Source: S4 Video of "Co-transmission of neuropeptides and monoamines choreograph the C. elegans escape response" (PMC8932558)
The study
The authors touch C. elegans or tap their plates, and use mutants and transgenic animals to test what the neuropeptide gene flp-18 does in the escape response. flp-18 is expressed in several neurons, including RIM, which also make the transmitter tyramine, and AVA.

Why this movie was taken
It shows the touch response of an animal overexpressing FLP-18, called FLP-18(+++), which carries a high-copy flp-18 transgene under its own promoter. S3 Video is the wild-type counterpart. The animal is gently touched behind the head with an eyelash. In the paper's behavioural assays, young adults move freely on agar plates with a thin bacterial lawn. This is a single greyscale transmitted-light view; the worm appears dark on a pale background and no fluorescent marker is shown. There is no printed clock or scale bar in the frames supplied; the frame interval and the moment of touch are not stated.

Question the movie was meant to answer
How does an animal with excess FLP-18 move its head and body when touched behind the head?

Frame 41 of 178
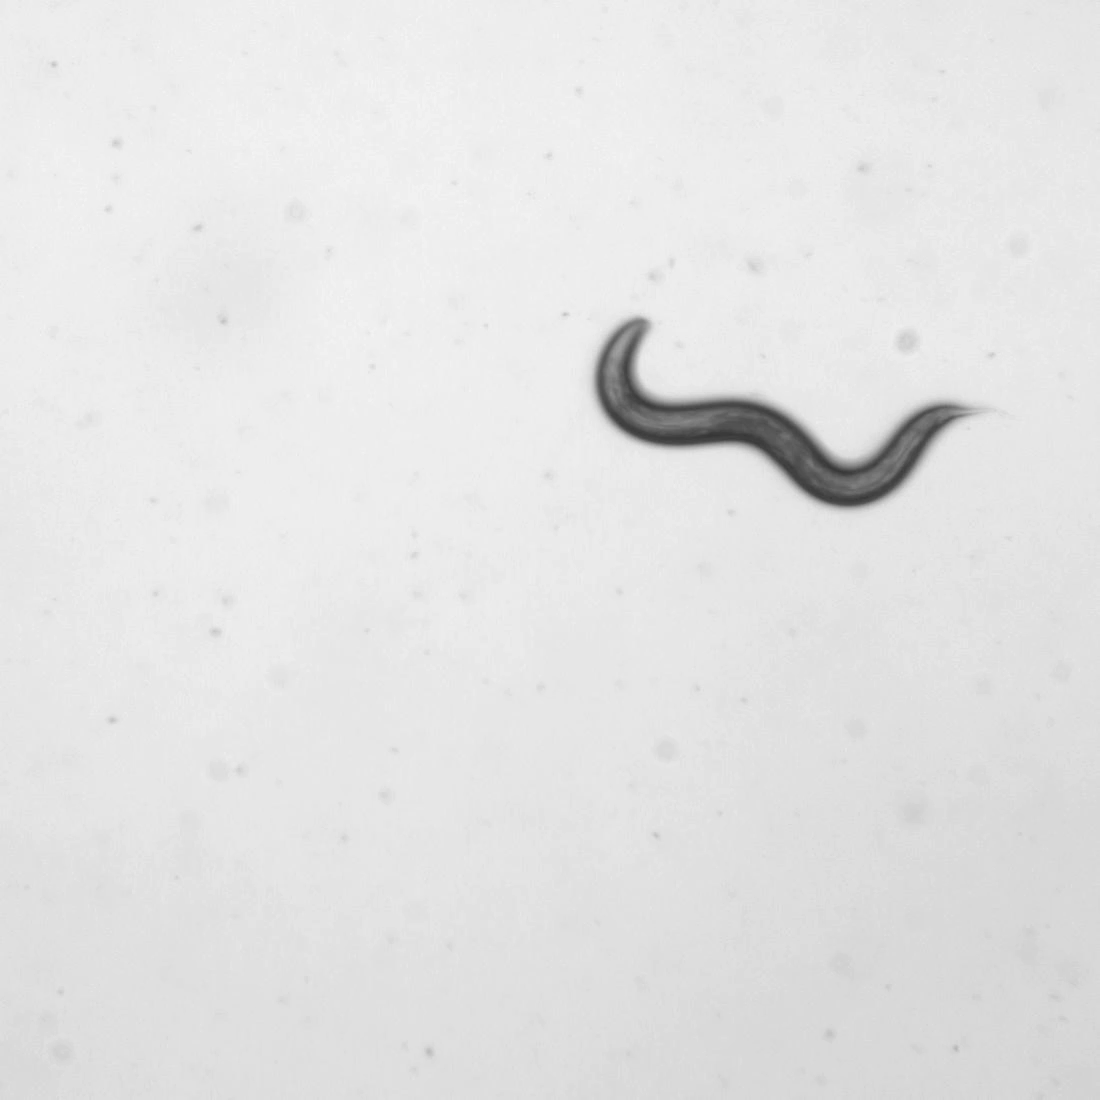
The animal is holding a travelling-wave posture, with its blunt head curled deeply to one side, a shallow opposite bend at midbody, another strong bend behind it and the tapered tail trailing. Each bend reflects body-wall muscle contracting on one side while the opposite side relaxes; cholinergic motor neurons excite the muscle and GABAergic neurons inhibit the opposing side. Head and neck muscles have their own motor circuit, so the head can swing semi-independently of the body.

In wild-type worms, other work shows that gentle touch behind the head activates the touch receptor neurons ALM and AVM. These drive AVA and other backward command interneurons, producing a reversal, often followed by a deep ventral turn. RIM releases tyramine, which opens LGC-55 chloride channels in neck muscle and stills the head during the reversal. RIM and AVA also make FLP-18 peptides, which act on slower G-protein-coupled receptors, so this animal tests what excess peptide does to bending and to head suppression.

No eyelash is in view, so this could be before or after touch. One frame cannot show whether the worm is crawling, reversing or paused. The deep head curl may be an ordinary foraging or steering bend, or possibly an effect of excess FLP-18.

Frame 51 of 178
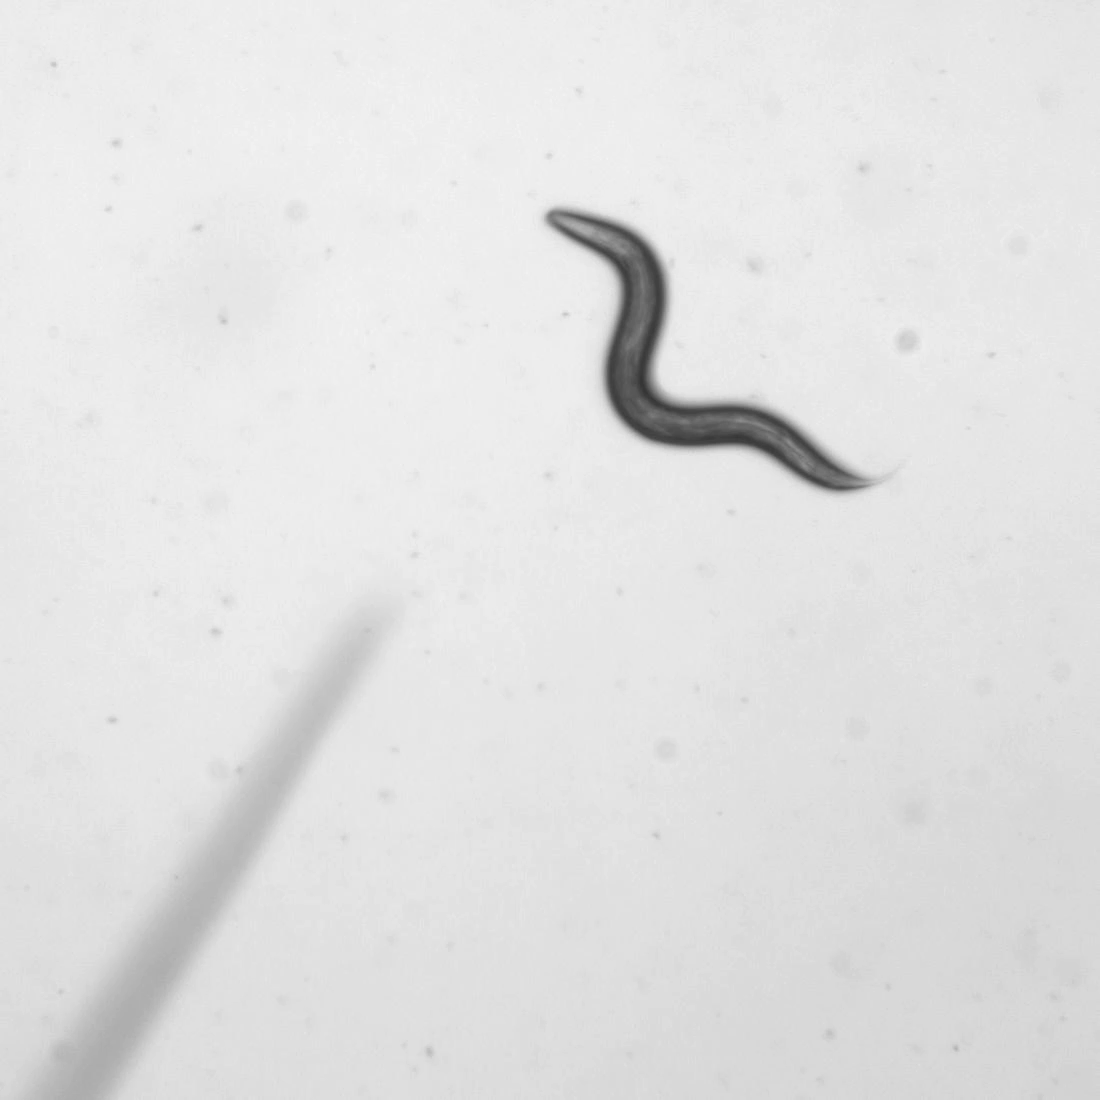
The animal is crawling forward. Its head and neck lead while the tail is drawn along the path the body has already taken, and the bends stay almost fixed on the agar as the body slides through them. Relative to the body, each bend therefore travels from head toward tail, pushing the worm forward with little slip. In other work, this gait is driven by B-type cholinergic motor neurons, promoted by AVB and PVC, with stretch feedback helping pass each bend backward.

The head uncurls, straightens and swings to the opposite side, and that new bend then sits in the neck as the nose pushes on. Head suppression is not engaged, and RIM and AVA are probably relatively quiet. This makes the earlier deep curl most likely one phase of forward undulation, though excess FLP-18 could still affect its depth.

The eyelash is approaching but has not reached the worm, so this is baseline locomotion before the contact now being set up.

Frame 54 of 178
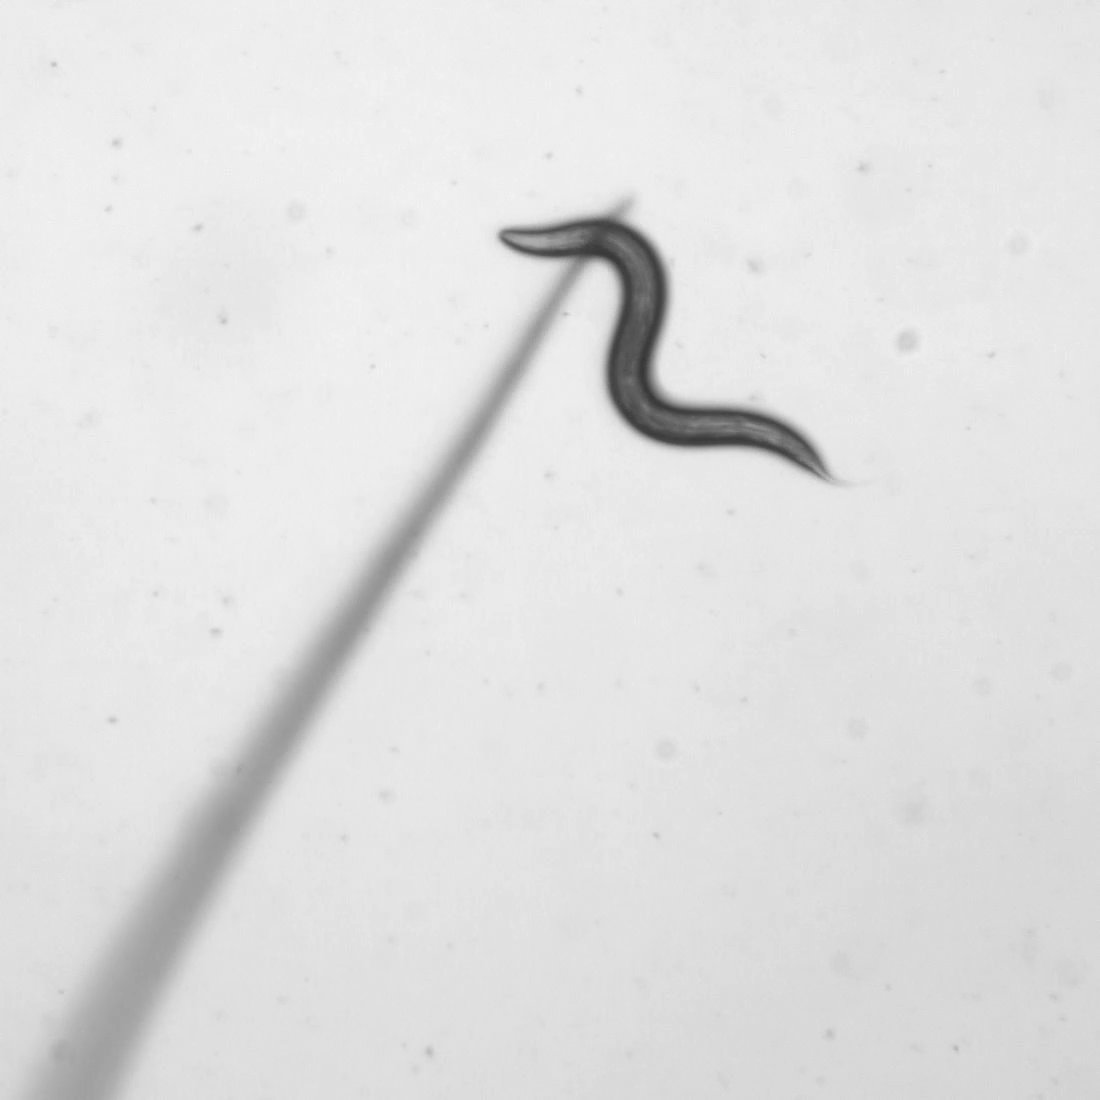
The worm is still crawling forward as the eyelash reaches its anterior body, so the stimulus is arriving but no escape is visible yet. The nose keeps advancing, the tail follows along the same path, and the midbody bends stay nearly fixed on the agar. The head bends sharply toward the eyelash side, then begins to straighten as it pushes on, so head movement is not suppressed.

The eyelash now crosses the neck, roughly at the back of the pharynx, and has come nearly into focus, so contact is probably beginning; overlap alone cannot prove that it is pressing. This site lies over the processes of ALM and AVM. In other work, indentation here opens MEC-4/MEC-10 channels within milliseconds, and the signal passes to the command interneurons. Continued forward movement suggests that pressure has only just begun, or that AVA and RIM have not yet overridden the forward circuit. Nothing here can yet be attributed to excess FLP-18.

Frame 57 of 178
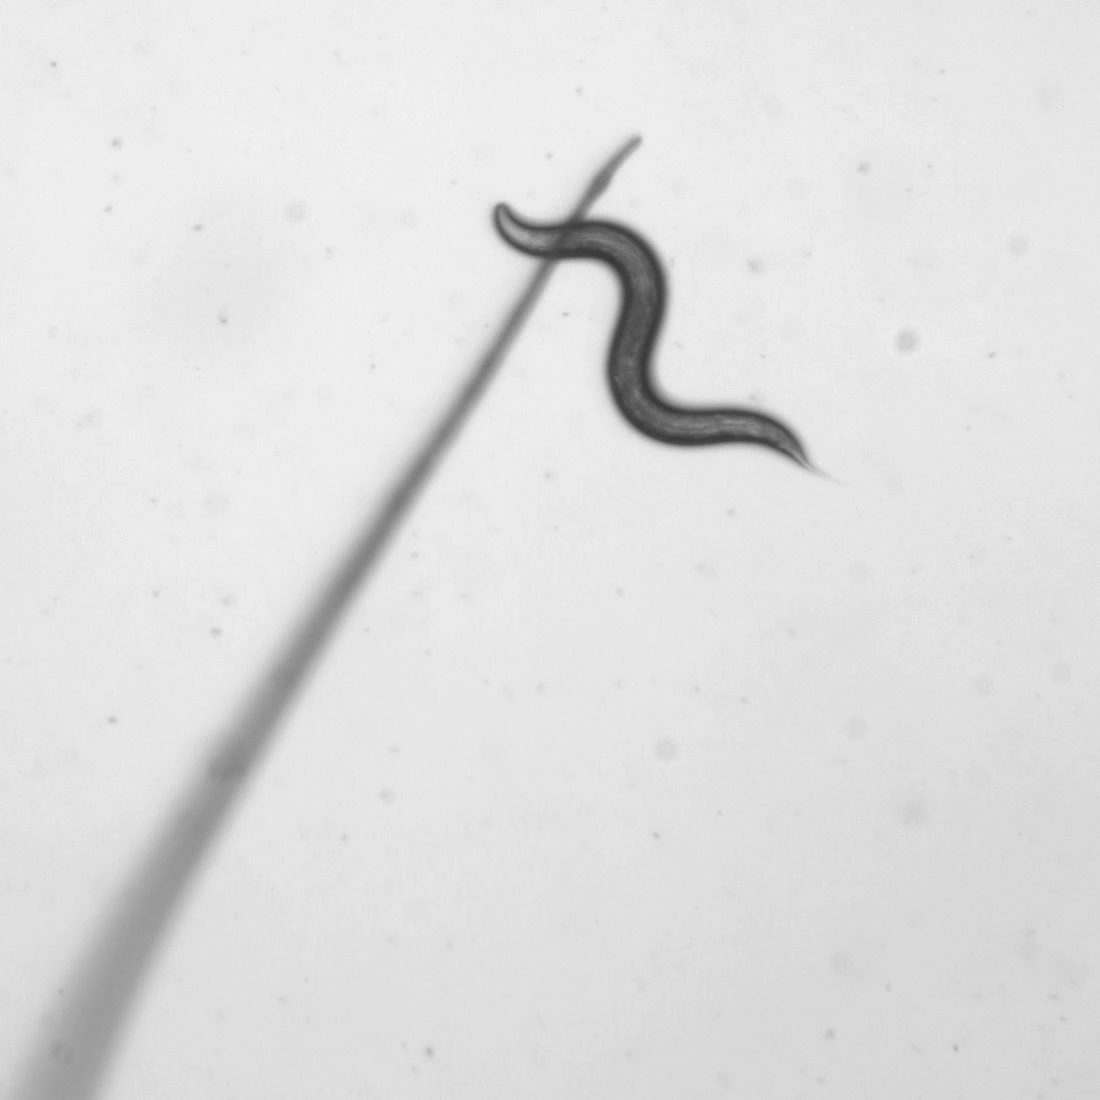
The worm is still in forward crawl, and no reversal has begun even though the eyelash lies across its neck. The tail draws a little further along the existing path and the midbody bends keep their places on the agar, so the forward motor circuit still dominates. The nose gains little ground because the head is now curling sharply to the side opposite its last bend.

That curl means the head and neck muscles are still alternating. Tyramine-driven head suppression is therefore not visible, and RIM has probably not been strongly recruited. The curl looks like the next undulation or foraging swing. A direct reaction to touch is possible, but an effect of excess FLP-18 cannot be separated from either.

Contact probably had not begun in earnest at the last note, since the eyelash blurred again before sharpening across the neck slightly closer to the nose. Pressure on the ALM/AVM field is most likely only now arriving, so the unchanged direction is not yet evidence of a weak escape.

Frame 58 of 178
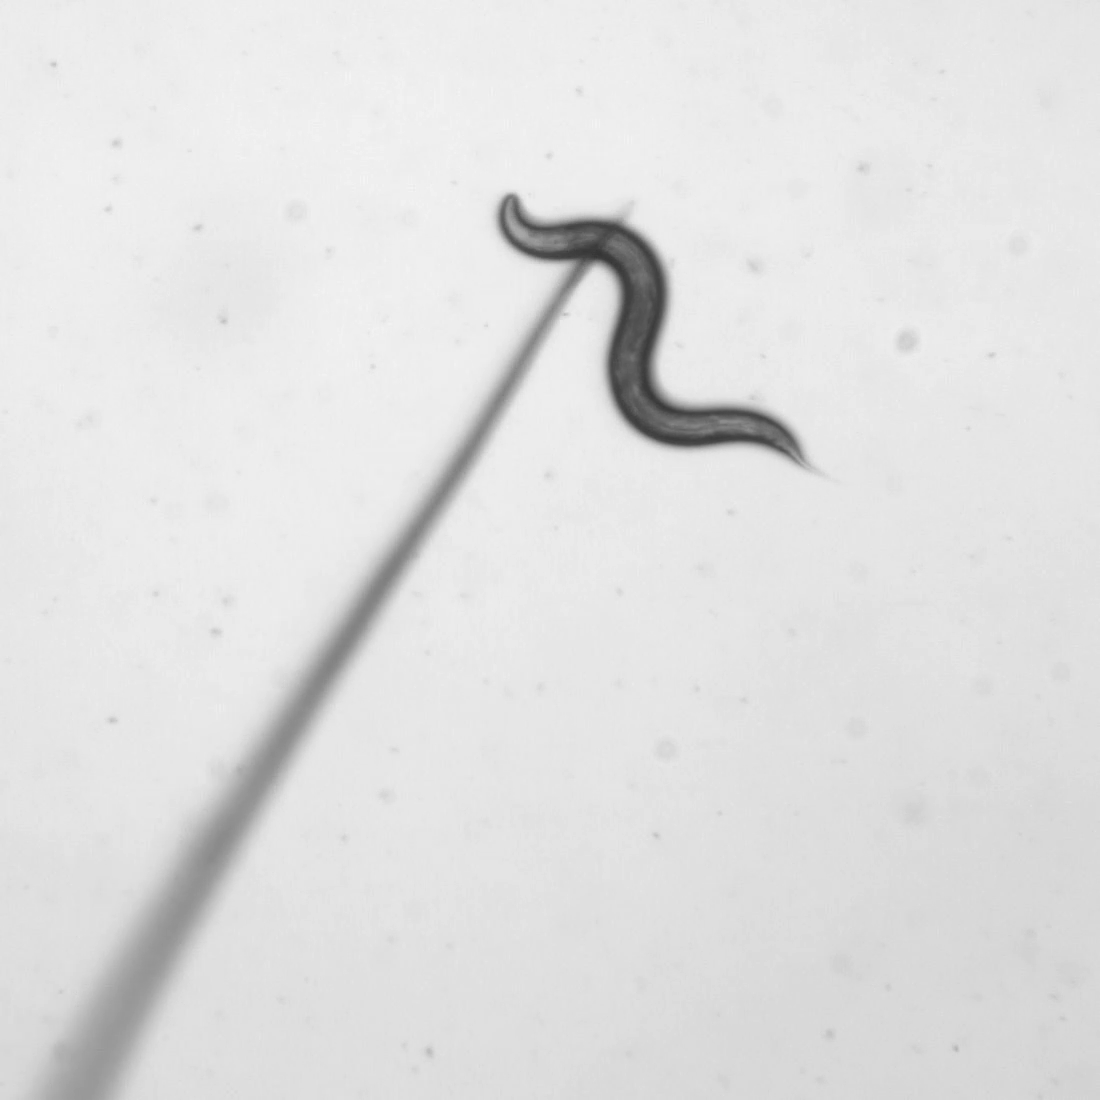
The worm has not begun to back up, although the eyelash is being drawn back across its anterior body. The shaft is still soft in focus and the neck beneath it stays sharp and undisplaced, so contact is light at most and the full stroke has probably not yet been delivered. The tail edges slightly further along its old path and the midbody bends barely move, which fits the last of forward crawling and gives no sign of AVA-driven A-type motor neurons taking over.

The head curls a little more tightly, carrying the nose sideways with no forward gain. Neck muscle on the inside of that bend is therefore still shortening, and head suppression by tyramine is not evident. This probably completes the swing already under way, though an early touch reaction remains possible.

The eyelash now crosses a little over a quarter of a body length behind the nose, still over the ALM/AVM field, with only its tip projecting past the worm. In other work these neurons respond to both onset and release of indentation, so a moving stroke is an effective stimulus. One frame is too short to judge excess FLP-18.

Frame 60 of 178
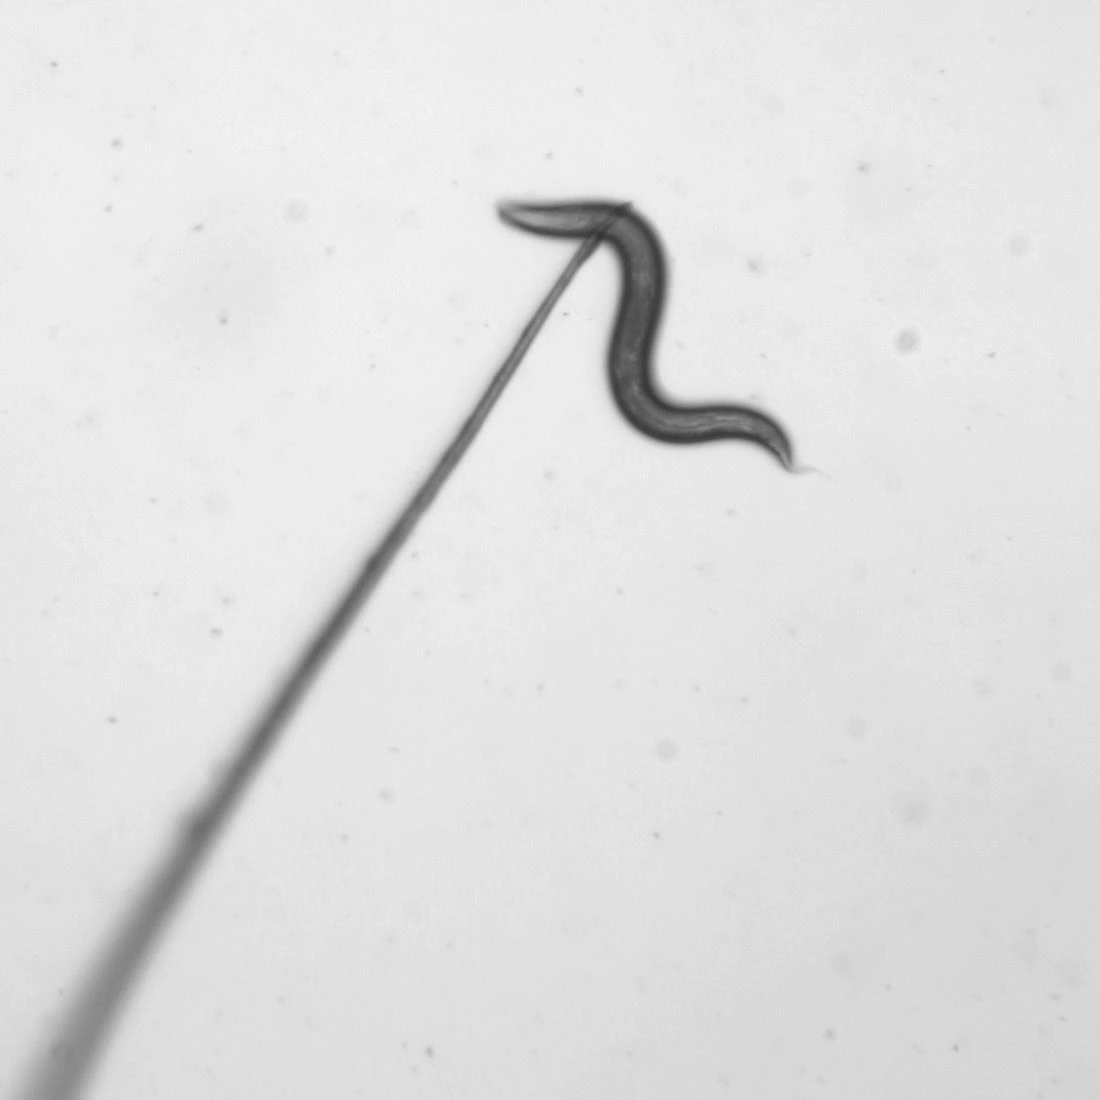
The eyelash now appears to be pressing on the worm's neck, and the head has abruptly uncurled, but the worm has not started to reverse. The eyelash comes into sharp focus at the neck bend as the head and neck blur, then the head settles almost straight, so firm contact probably falls here.

The neck shifts sideways with hardly any nose advance, which suggests that the eyelash is partly pushing it. Fast relaxation of the curled side is also possible, through a touch reflex or early tyramine-gated inhibition, as is an ordinary swing back. A straight head at one moment does not establish head suppression.

Behind the contact, the midbody bends hold their places and the tail bends and draws in slightly, with no backward push along its path. ALM and AVM have probably been stimulated, but AVA-driven backing is not yet visible, and nothing can yet be attributed to excess FLP-18.

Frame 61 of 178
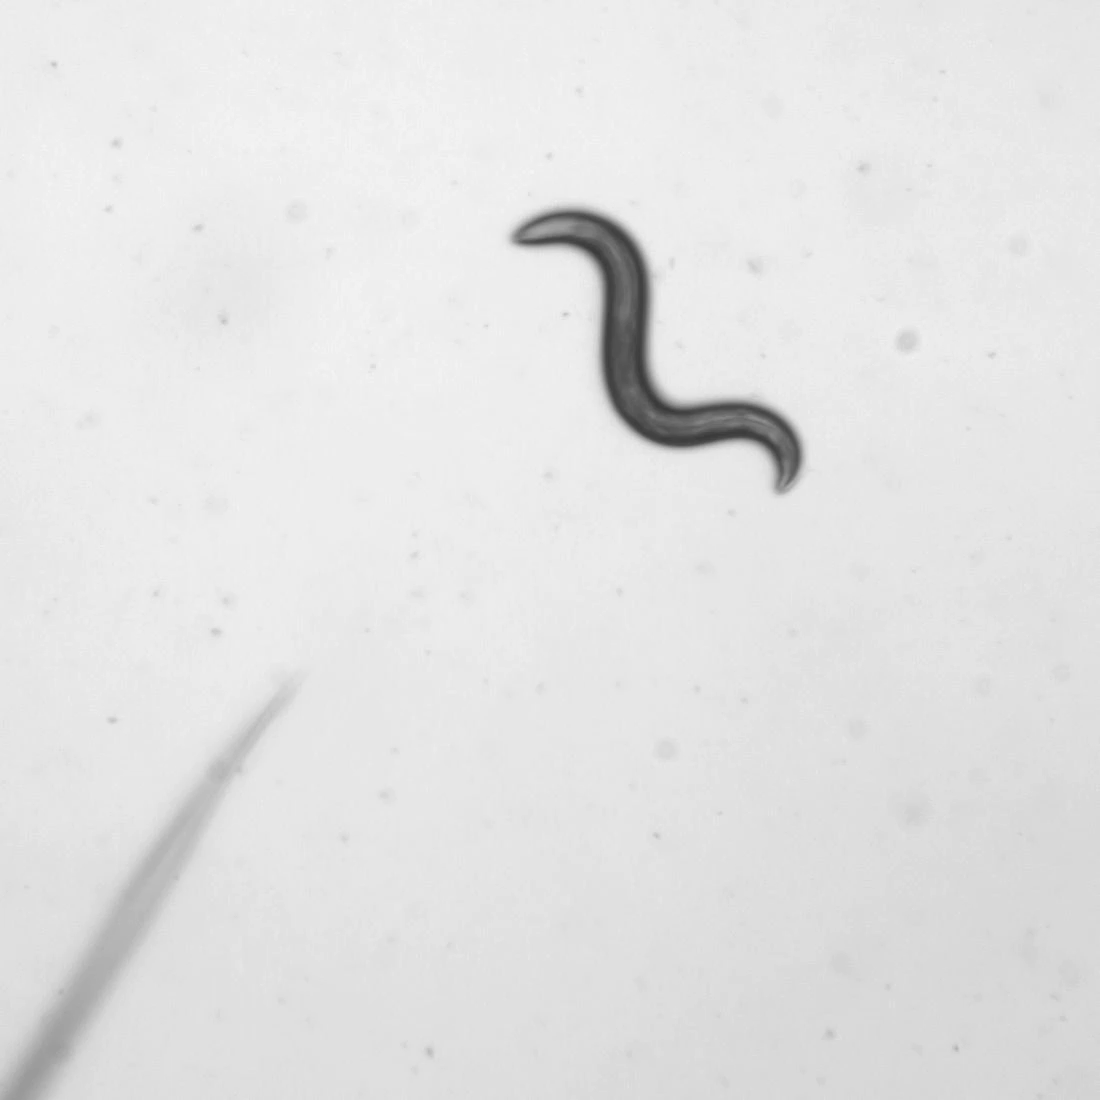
The worm now appears to be switching from forward crawl to a reversal, just as the eyelash is pulled away. The nose draws back, the stretch between nose and posterior bend shortens, and more of the body passes beyond that nearly fixed bend into a hooked tail. A new bend leading at the tail fits backward propulsion, in which, from other work, AVA drives A-type motor neurons and bending waves run tail to head. The touch signal from ALM and AVM has therefore probably taken over from the forward circuit. The tail bending in the last note may have been the first hint of this.

The neck's sideways shift toward the departing eyelash could be drag or recoil, but that would not readily push the tail outward.

The head settles into a gentle arc continuous with the neck. Tyramine release from RIM may have begun, but one step cannot show whether head swinging is suppressed or whether excess FLP-18 alters it.

